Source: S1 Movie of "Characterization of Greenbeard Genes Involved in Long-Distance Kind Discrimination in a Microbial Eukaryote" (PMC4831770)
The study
The authors mix germinating asexual spores (conidia; once germinated, germlings) of the filamentous fungus Neurospora crassa, from the laboratory strain and from wild isolates, and test how germlings of the same or different genetic background behave towards each other. Chemotropic interaction is defined as reoriented growth of germlings toward each other; it can involve specialised structures called conidial anastomosis tubes and may lead to cell fusion.

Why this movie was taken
It is a live example of one pairing of two genetically different strains. Green: laboratory strain FGSC 2489 expressing cytoplasmic GFP. Red: strain P4472 stained with the membrane-selective endocytic dye FM4-64. Single panel, fluorescence over a transmitted-light view. Filming followed 4 h after inoculation; one picture every 30 s, and the printed clock runs from 00:00:00 to 02:32:00 h. The caption gives a 10 µm scale bar, but none is evident in the two frames checked. Arrows were added by the authors: yellow refers to pairs of the same strain, red to pairs of different strains.

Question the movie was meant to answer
How do neighbouring germlings of the same strain and of the two different strains grow relative to each other over time?

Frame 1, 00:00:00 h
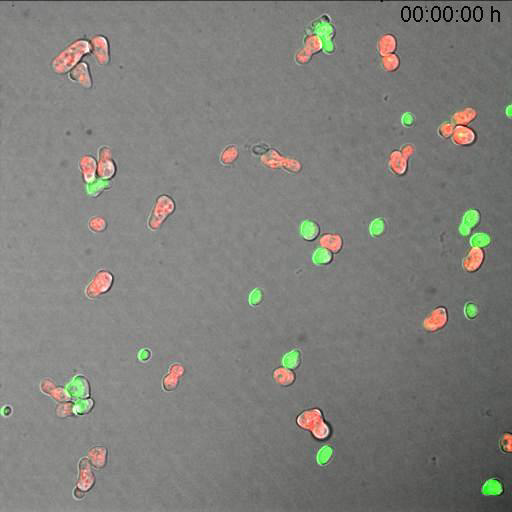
Two genetically different Neurospora strains share one field at the start of germination, when each conidium has taken up water, swollen and begun to set up a growth pole. Cytoplasmic GFP fills the FGSC 2489 cells. In P4472, FM4-64 enters by endocytosis and marks internal membranes, giving those cells a mottled interior with dark spaces, probably vacuoles or other unstained organelles.

In other work on N. crassa, secretion focused at one tip pushes out a germ tube, and germlings of like type sense a diffusible signal, take turns sending and receiving it (the MAK-2 and SO proteins alternate at the tips), then steer toward each other and may fuse into a shared network. The experiment asks whether that dialogue also works between strains, or whether cells home only on their own kind.

At this point, polarity is only beginning. Several P4472 cells are elongated or carry a short, blunt outgrowth, and a few FGSC 2489 cells do too, but many FGSC 2489 conidia are still round or oval. No long tubes reach toward a neighbour. Mixed and same-strain clusters already touch, but these contacts probably come from how the spores settled, so they say nothing yet about attraction. The separated cells will be the more telling test.

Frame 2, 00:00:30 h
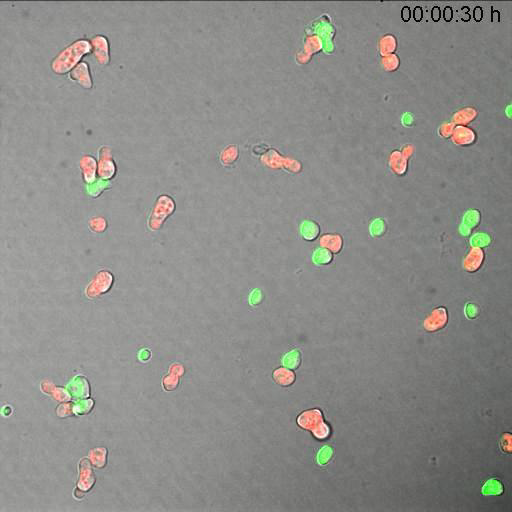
Neither strain visibly grew or turned over these 30 s. The short outgrowths on P4472 cells keep their length and direction, the round FGSC 2489 conidia show no new bump, and every contact and gap between neighbours is unchanged. The cells are probably still delivering wall and membrane material to their growth sites, but a young germ tube probably extends too little in half a minute to show at this scale. The slightly different FM4-64 mottling inside P4472 cells could be organelles shifting or a small change in focus, so it is not evidence of a response.

One caution on the earlier note: some two-lobed cells with a narrow waist may be conidia that have not separated from their chain, rather than cells with a germ tube. Lengthening of one lobe would tell these apart. The stillness also gives a baseline: the isolated cells are not drifting, so later closing of a gap would more likely reflect growth.

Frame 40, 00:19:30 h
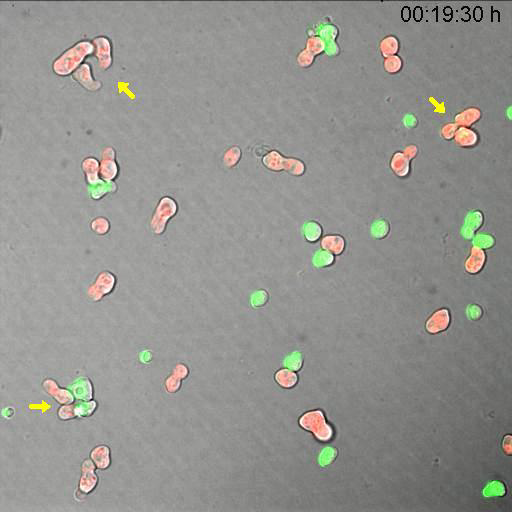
Some germlings are now growing toward one another, the first hint of chemotropism, and it is clearest within one strain. In the separate group of three P4472 cells, the lower cell's tip has lengthened and curved sideways while its neighbour has extended downward, narrowing the space between them. That two-sided bending is better evidence than contact, since settling would not curve a tip. In other N. crassa work such steering means the polarity machinery shifts toward the partner's signal; here that is inferred. The other two arrowed P4472 pairs were already so close that attraction is hard to separate from expansion, and fusion cannot be judged.

One mixed pair gives a weaker sign. A P4472 cell touching an oval FGSC 2489 conidium also faces the lower lobe of an elongated FGSC 2489 cell just beyond it. The gap to that lobe has shrunk from about two thirds of a conidium's width to about one third. Swelling of both cells could explain part of this, so attraction between strains is only possible.

Isolated FGSC 2489 conidia remain round, some slightly plumper, so they are probably still swelling.

Correcting the last note, the whole field does shift slightly, so growth must be judged relative to neighbours.

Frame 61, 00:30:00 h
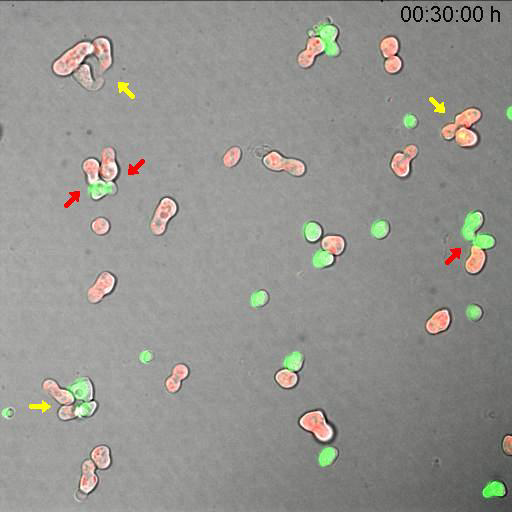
The P4472 pair already steering toward each other keeps closing its gap. In the separate group of three, the curved tip of the lower cell has lengthened and turned up, while its neighbour has extended down to meet it. The tips now nearly touch or touch, so the bending is being sustained, as expected if each tip keeps adding wall and membrane on its partner's side. Contact is not fusion: no material visibly passes between the cells.

A mixed pair is also drawing together. The P4472 cell that touches the oval FGSC 2489 conidium has become bean-shaped, with its near end narrowing into a short neck that points at the elongated FGSC 2489 cell. That cell's lower lobe has broadened and moved down, and the gap between them is now only about a fifth of a conidium's width. Growth on both facing sides fits attraction between strains, though crowding or ordinary germ-tube emergence could contribute. In the other marked mixed cluster, the cells were already touching and changed little.

Isolated FGSC 2489 conidia still show no tubes. They probably remain behind in germination, so their lack of homing does not yet show discrimination.

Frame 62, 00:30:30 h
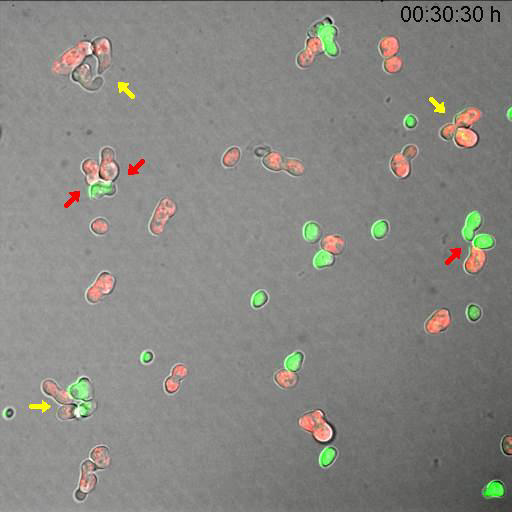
Neither strain visibly grew or changed course in these 30 s. A focus change redraws every cell at once, so the apparent reshaping is not a response. In the P4472 pair that has been steering together, the hooked tip and its descending neighbour keep their positions. Both tips still seem to have their own outlines, so they are probably at or just before contact, with no sign of fusion.

The new focal plane also weakens two readings. Isolated FGSC 2489 conidia now look narrower and more oval, so the slight plumpness I earlier took for swelling may have been focus; they still have no germ tubes. One two-lobed P4472 cell now shows a distinct boundary at its waist and weaker FM4-64 signal in the small lobe, which fits an attached second conidium better than a young germ tube, though the lobe may simply lie at another depth.

The bean-shaped P4472 cell still leans toward FGSC 2489, but no further, leaving attraction between strains unresolved.

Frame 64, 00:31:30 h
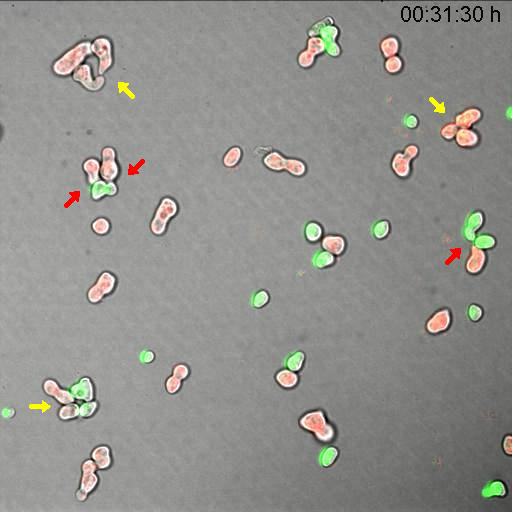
Neither strain grew or turned measurably in this minute. The cells held their shape through the first half, then every outline changed at once with focus, too abruptly and uniformly for growth. The GFP fringe along one side of the FGSC 2489 conidia is likewise probably misregistration, not leaking cytoplasm.

The new plane does inform anatomy. In the two-lobed P4472 cell I suspected of carrying an attached conidium, both lobes now show similar FM4-64 signal, and the boundary at the waist is no longer distinct. My earlier reading is therefore weaker: the small lobe may have lain at another depth, and a young germ tube is possible again.

The hooked P4472 tip and its descending partner still meet or nearly meet, with no sign of fusion. The bean-shaped P4472 cell tapers toward the junction of the two FGSC 2489 cells, but without new extension this does not show attraction between strains. Isolated FGSC 2489 conidia still lack germ tubes.

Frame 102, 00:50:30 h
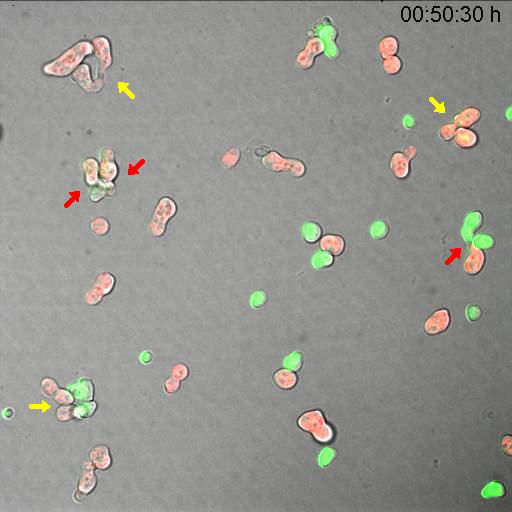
Two strains have now fused. In the mixed cluster with two red arrows, the FGSC 2489 cell lost most of its GFP within about four minutes, while one touching P4472 cell gained it from about 32:00. The second P4472 cell followed roughly three minutes later, from about 35:00, and levelled off by about 38:00. Loss in the donor with matching gain in its neighbours fits cytoplasm flowing through a newly opened pore; leakage or bleaching would not fill P4472. The stepwise timing suggests two separate fusions, or a later opening between the P4472 cells. I earlier said this cluster changed little, but its contacts were evidently fusion-competent. Fusion does not show homing, however, since these cells already touched.

The bean-shaped P4472 cell has sharpened its narrow end into a pointed tip, and the elongated FGSC 2489 cell's lobe has grown down to meet it, closing their gap by about 40:00. Two cells extending into a space between them is better evidence of attraction between strains, but no GFP has crossed. In the steering P4472 pair the tips stay together, but without GFP fusion there cannot be judged; their larger neighbour extends a tapered tip outward, away from the group. Isolated FGSC 2489 conidia still lack germ tubes.

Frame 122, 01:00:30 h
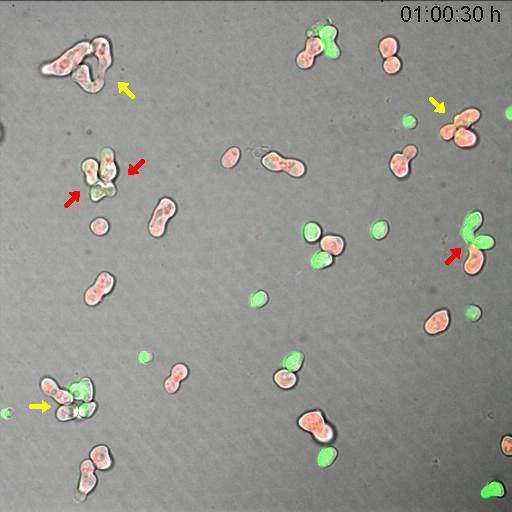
The fused mixed group is now settling rather than forming new connections. The FGSC 2489 donor stays dim and both P4472 partners keep their GFP at a similar level, as expected if the pores remain open and soluble protein has nearly evened out. All three cells keep intact outlines, with no obvious collapse. In other N. crassa work, differences at plp-1/sec-9 or rcd-1 trigger rapid death of fused cells [PMC8092235], while some other incompatibility loci do not kill germlings at once [PMC6455062]. Rapid death is not evident here, though without a viability dye it cannot be excluded.

In the steering P4472 group, the hooked cell and its descending partner now form what looks like one continuous bent tube. This could mean firm adhesion or fusion, but sharper focus contributes and no cytoplasmic marker shows mixing. Their larger neighbour's outward tip has advanced only slightly.

The bean-shaped P4472 cell's pointed end now meets the lobe of the bright elongated FGSC 2489 cell, without clear GFP uptake, so there is still no sign of an open pore. Isolated FGSC 2489 conidia remain tubeless, so homing across longer distances is still untested.

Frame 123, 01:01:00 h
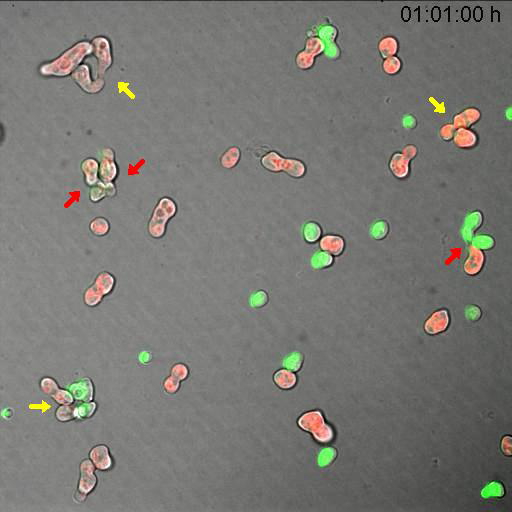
Neither strain visibly grew, turned or opened a new connection in these 30 s. All cells changed contrast together, which fits a focus shift rather than a response.

The new plane weakens one reading. In the steering P4472 pair, the descending cell now narrows where it meets the hooked tip, which looks like a separate rounded end, so the "continuous bent tube" I described last time depended partly on focus. The tips are still together, which fits adhesion, but nothing here shows that their cytoplasm has joined.

Several P4472 cells, including the bean-shaped one, now show sharper rounded spaces free of FM4-64. These are probably vacuoles or other organelles brought into focus; because they also appear in cells touching no FGSC 2489 partner, they do not indicate an incompatibility reaction. The fused mixed group keeps its shared GFP and intact outlines, while the bean-shaped cell still shows no clear GFP uptake. Isolated FGSC 2489 conidia remain without tubes.

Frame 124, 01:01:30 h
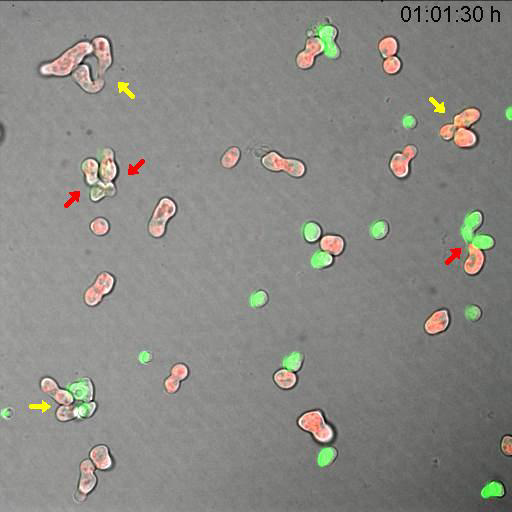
Neither strain visibly grew, turned or opened a new connection in these 30 s. What changed lies inside P4472 cells: the FM4-64-free rounded spaces that were sharp a moment ago are fainter or differently arranged in several of them, including an isolated two-lobed cell and a lone tapered one, while their outlines hold. Vacuoles and other organelles do move in living hyphae, but so many unconnected cells changing together fits a slight focus shift better. Either way, cells without an FGSC 2489 partner share the change, so it is not a sign of incompatibility.

The bean-shaped P4472 cell keeps its narrow end against the FGSC 2489 pair, and its body has gained no clear GFP while those neighbours stay bright, so there is still no evidence of an open pore. The fused group keeps its shared, dim GFP, the steering P4472 tips remain together, and isolated FGSC 2489 conidia still lack tubes.

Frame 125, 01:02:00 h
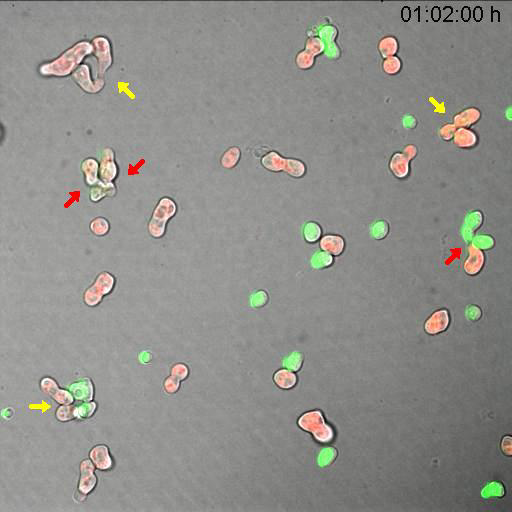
Neither strain visibly grew, turned or opened a new connection in these 30 s. The cells kept their outlines and contacts, and only the FM4-64 pattern inside P4472 cells shifted again, in isolated cells as well as in those touching FGSC 2489. Organelle movement or a slight focus change would both fit, and neither points to a response to a partner.

The bean-shaped P4472 cell deserves one caution. It has a warmer tint than many other P4472 cells, which could suggest a trace of GFP. However, the nearby arrowed P4472 trio, which touches no FGSC 2489 cell, has a similar tint, so strong FM4-64 signal or overlap between channels is a likelier cause. Its FGSC 2489 neighbours also stay bright, unlike the donor in the fused group, so an open pore remains unsupported.

The fused cells keep their dim, shared GFP, the steering P4472 tips stay together, and isolated FGSC 2489 conidia still lack tubes.

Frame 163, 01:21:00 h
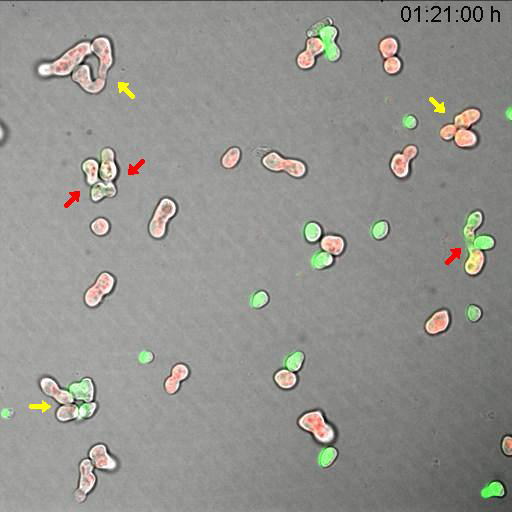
The bean-shaped P4472 cell has now fused with the elongated FGSC 2489 cell at its tapered end. GFP in the P4472 cell jumped to its new level between 01:05:30 and 01:06:00, while the donor fell steeply and kept fading for a few minutes more, as expected if a pore opened and soluble cytoplasm rushed through. FM4-64 spots also appear in the FGSC 2489 cell, so dyed membranes or organelles probably crossed the other way, although dye could also spread through the joined plasma membranes. The adjacent oval FGSC 2489 cell stays bright although it has touched the same P4472 cell since the start, so touching alone is not enough.

This third P4472 cell to receive GFP gives the best case so far for attraction between strains: it and its partner first grew across a short gap past the oval conidium, then fused where their tips met. The distance was small, so crowding is not fully excluded. Both partners keep intact outlines, with no obvious incompatibility collapse.

The steering P4472 group's outward tip has advanced slightly, and a P4472 cell in another pair now extends a short point away from its neighbour. Isolated FGSC 2489 conidia remain tubeless.

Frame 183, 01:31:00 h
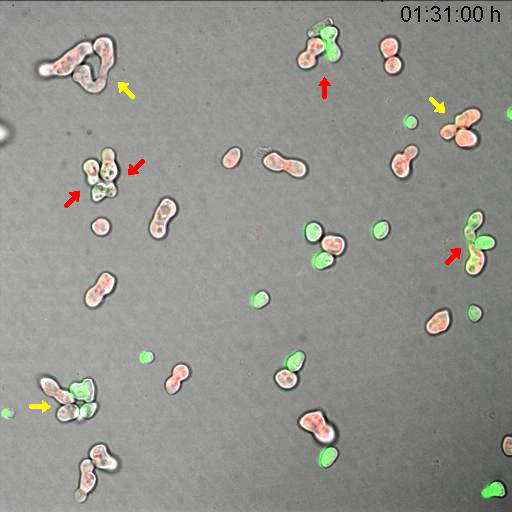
The bean-shaped P4472 cell and its FGSC 2489 partner remain joined and keep mixing contents. GFP is still shared between them, and FM4-64 spots and rounded dark spaces change position in both cells from moment to moment. This fits organelles moving through living, continuous cytoplasm, though focus contributes. More than 20 minutes after the pore apparently opened, both outlines are intact, so there is still no obvious incompatibility collapse. The older fused trio also keeps its shape; its mottled interior could include vacuoles, but it was mottled before and does not by itself indicate a death response.

The authors now mark another mixed contact, where a two-lobed P4472 cell lies against a two-lobed FGSC 2489 cell. The donor stays bright and P4472 gains no clear GFP, so this is at most adhesion or an early interaction, with no evidence of an open pore.

Elsewhere, tips show no clear advance beyond the field shift, and isolated FGSC 2489 conidia remain tubeless.

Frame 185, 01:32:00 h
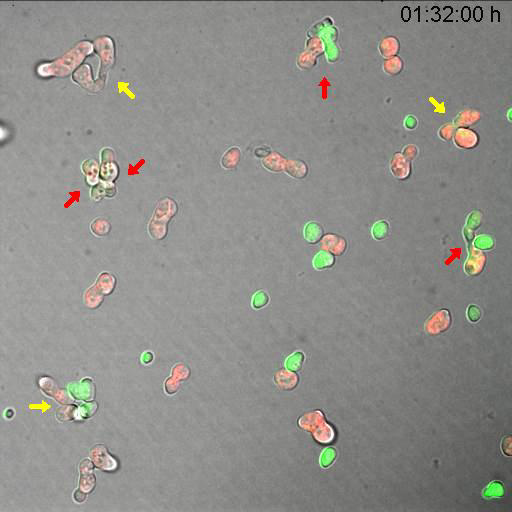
The fused bean-shaped P4472 cell and its FGSC 2489 partner appear to be joined through a slender neck. Neither strain clearly grew or opened a new connection in this minute, but a focus change now shows a thin, GFP-containing link running past the bright oval neighbour. A narrow link like this would let GFP and small organelles pass while each cell keeps its own shape. Both outlines remain intact, and the oval cell stays bright and separate.

The new plane also shows a clearer division at the waist of several two-lobed P4472 cells, which favours attached conidia or septated cells over young germ tubes in those cases.

The arrowed P4472 trio shows some GFP-channel signal near its junction. Weaker specks also appear in isolated P4472 cells, so autofluorescence or channel overlap is likelier than GFP transfer. In the recently marked mixed contact, the donor stays bright and P4472 still has no clear GFP. Isolated FGSC 2489 conidia remain tubeless.

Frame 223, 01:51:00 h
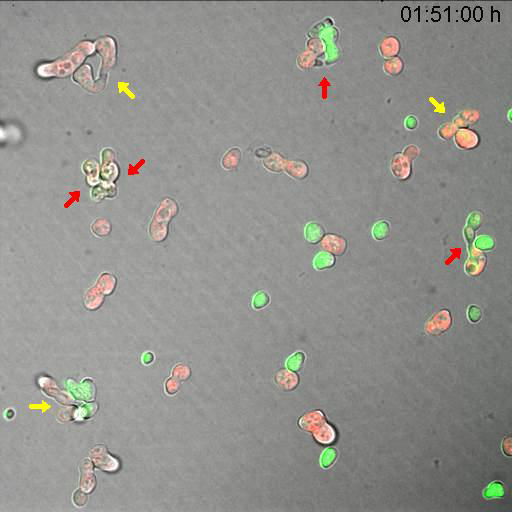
In the most recently marked mixed contact, the two strains are now growing toward each other. P4472 has pushed a small side bump from its lower lobe, on the face turned to FGSC 2489, since about 01:33. The bump is nearly free of FM4-64 and has lengthened until it spans most or all of the gap. The lower lobe of the FGSC 2489 cell has broadened toward it. A new outgrowth aimed at a partner, met by growth from the other side, fits chemotropism between strains, although the cells' upper lobes already touched. FGSC 2489 stays bright and P4472 gains no clear GFP, so no pore is evident.

In the cluster of two P4472 cells and two stacked FGSC 2489 cells, the upper FGSC 2489 cell is also budding out a lobe along the neighbouring P4472 germling.

The bean-shaped cell and its partner remain joined by the GFP-containing neck and keep rearranging vacuole-like spaces. They and the older fused trio keep their outlines. FM4-64 looks weaker in the trio, but several unfused P4472 cells have also paled, so bleaching or focus is likelier than death. Isolated FGSC 2489 conidia remain tubeless, so long-range homing is still untested.

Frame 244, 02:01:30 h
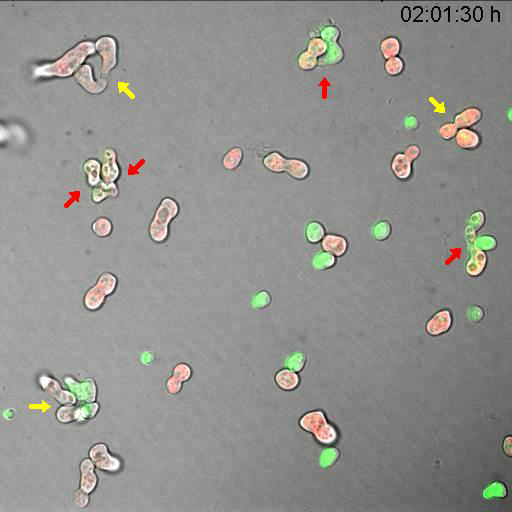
The two strains have now fused at a third mixed contact. The two-lobed P4472 cell gained GFP in both lobes after 02:01:00, while the bright FGSC 2489 cell against it dimmed. A focus change is under way, but P4472 cells elsewhere took on no such tint, so cytoplasm flowing through a newly opened pore is the better explanation. Both lobes brightened together, which suggests that their cytoplasm is continuous.

The upper lobes have touched since the start without mixing. The bump from P4472 reached FGSC 2489 only around 01:51 to 01:57, so the pore opened within roughly ten minutes of that new contact. GFP now also borders the base of the former gap, so this bridge is probably the fusion site, though the pore itself is not resolved.

In the cluster with two stacked FGSC 2489 cells, the upper FGSC 2489 cell's new lobe has lengthened along the P4472 germling without GFP crossing. The bean-shaped pair still shifts vacuole-like spaces through its bodies and neck, and it and the older fused trio keep intact outlines. The steering P4472 group's outward tip advanced slightly. Isolated FGSC 2489 conidia remain tubeless.

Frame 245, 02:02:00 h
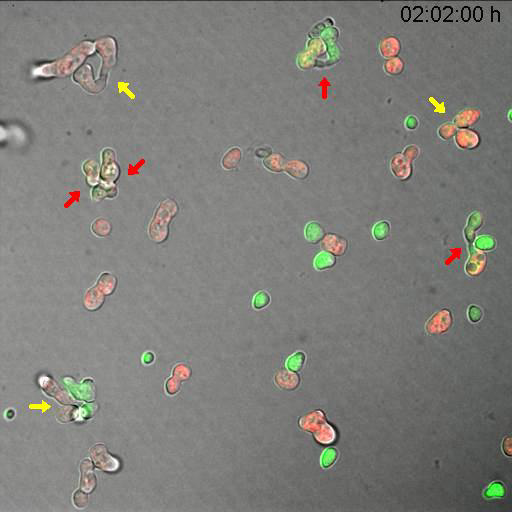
The newly fused two-lobed P4472 cell keeps filling with cytoplasm from its FGSC 2489 partner. GFP has risen further in both lobes to about the same level, while the donor has dimmed below most unfused FGSC 2489 conidia, so the two cells are already close to balance a minute after transfer began. All outlines changed with focus again, yet the GFP persists in this new plane and no similar gain appears in isolated P4472 cells. This strengthens the fusion reading and fits a pore that stays open while soluble protein evens out.

At the base of the former gap, a pale, outlined strip, the earlier bump from P4472, seems to link the partners, but the pore is still not resolved.

In the bean-shaped pair, the slender neck persists and the vacuole-like spaces are rearranged, though focus contributes. All three fused groups keep their outlines, with no obvious incompatibility collapse. Isolated FGSC 2489 conidia remain tubeless.

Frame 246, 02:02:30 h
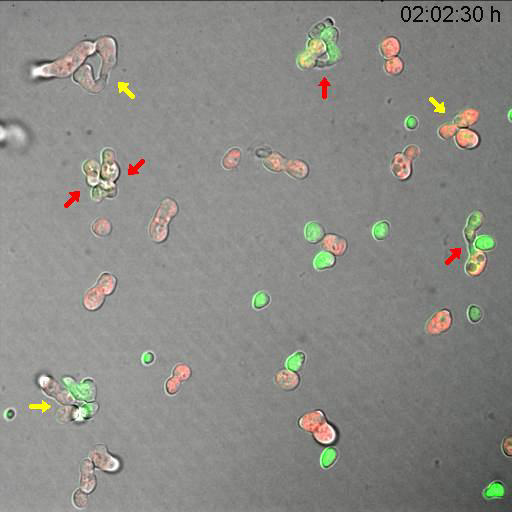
The newly fused pair has probably settled close to an even share of GFP. Both lobes of the P4472 cell keep the marker at about the level they had 30 s ago, and the FGSC 2489 donor stays dim, as expected once most soluble protein has mixed through an open pore. No new connection opened, and no tip clearly advanced.

In the bean-shaped pair, the GFP-containing neck persists, and the large vacuole-like spaces in the P4472 body are only slightly rearranged. An isolated two-lobed P4472 cell also shows larger, sharper dark spaces, so organelle movement or focus explains this better than a response to fusion.

In the arrowed P4472 trio, the end of the upper cell facing the junction now lacks FM4-64 and looks weakly GFP-like. Similar specks have come and gone here, and no FGSC 2489 cell touches it, so this is not evidence of transfer. Isolated FGSC 2489 conidia remain tubeless.

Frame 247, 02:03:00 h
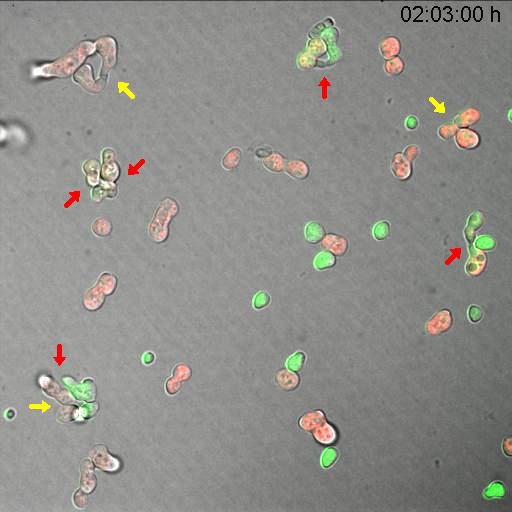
Neither strain visibly grew or opened a new connection in these 30 s. The authors now mark a mixed contact in the cluster with two stacked FGSC 2489 cells, where the elongated P4472 germling lies close to the lobe that the upper FGSC 2489 cell has been extending for about twenty minutes. Neither partner clearly changes shape in this step, and P4472 gains no clear GFP, so the cells may be in an early interaction, but there is no evidence of an open pore. The cells were already crowded together, but a new lobe growing along a partner is more than settling, so attraction is possible.

The bean-shaped P4472 cell rearranges its vacuole-like spaces again, and its GFP-containing neck to FGSC 2489 persists. This fits organelles moving in living, shared cytoplasm, with some help from focus. The most recently fused pair holds its GFP level, supporting near-complete mixing, and all fused groups keep intact outlines. Isolated FGSC 2489 conidia remain tubeless.

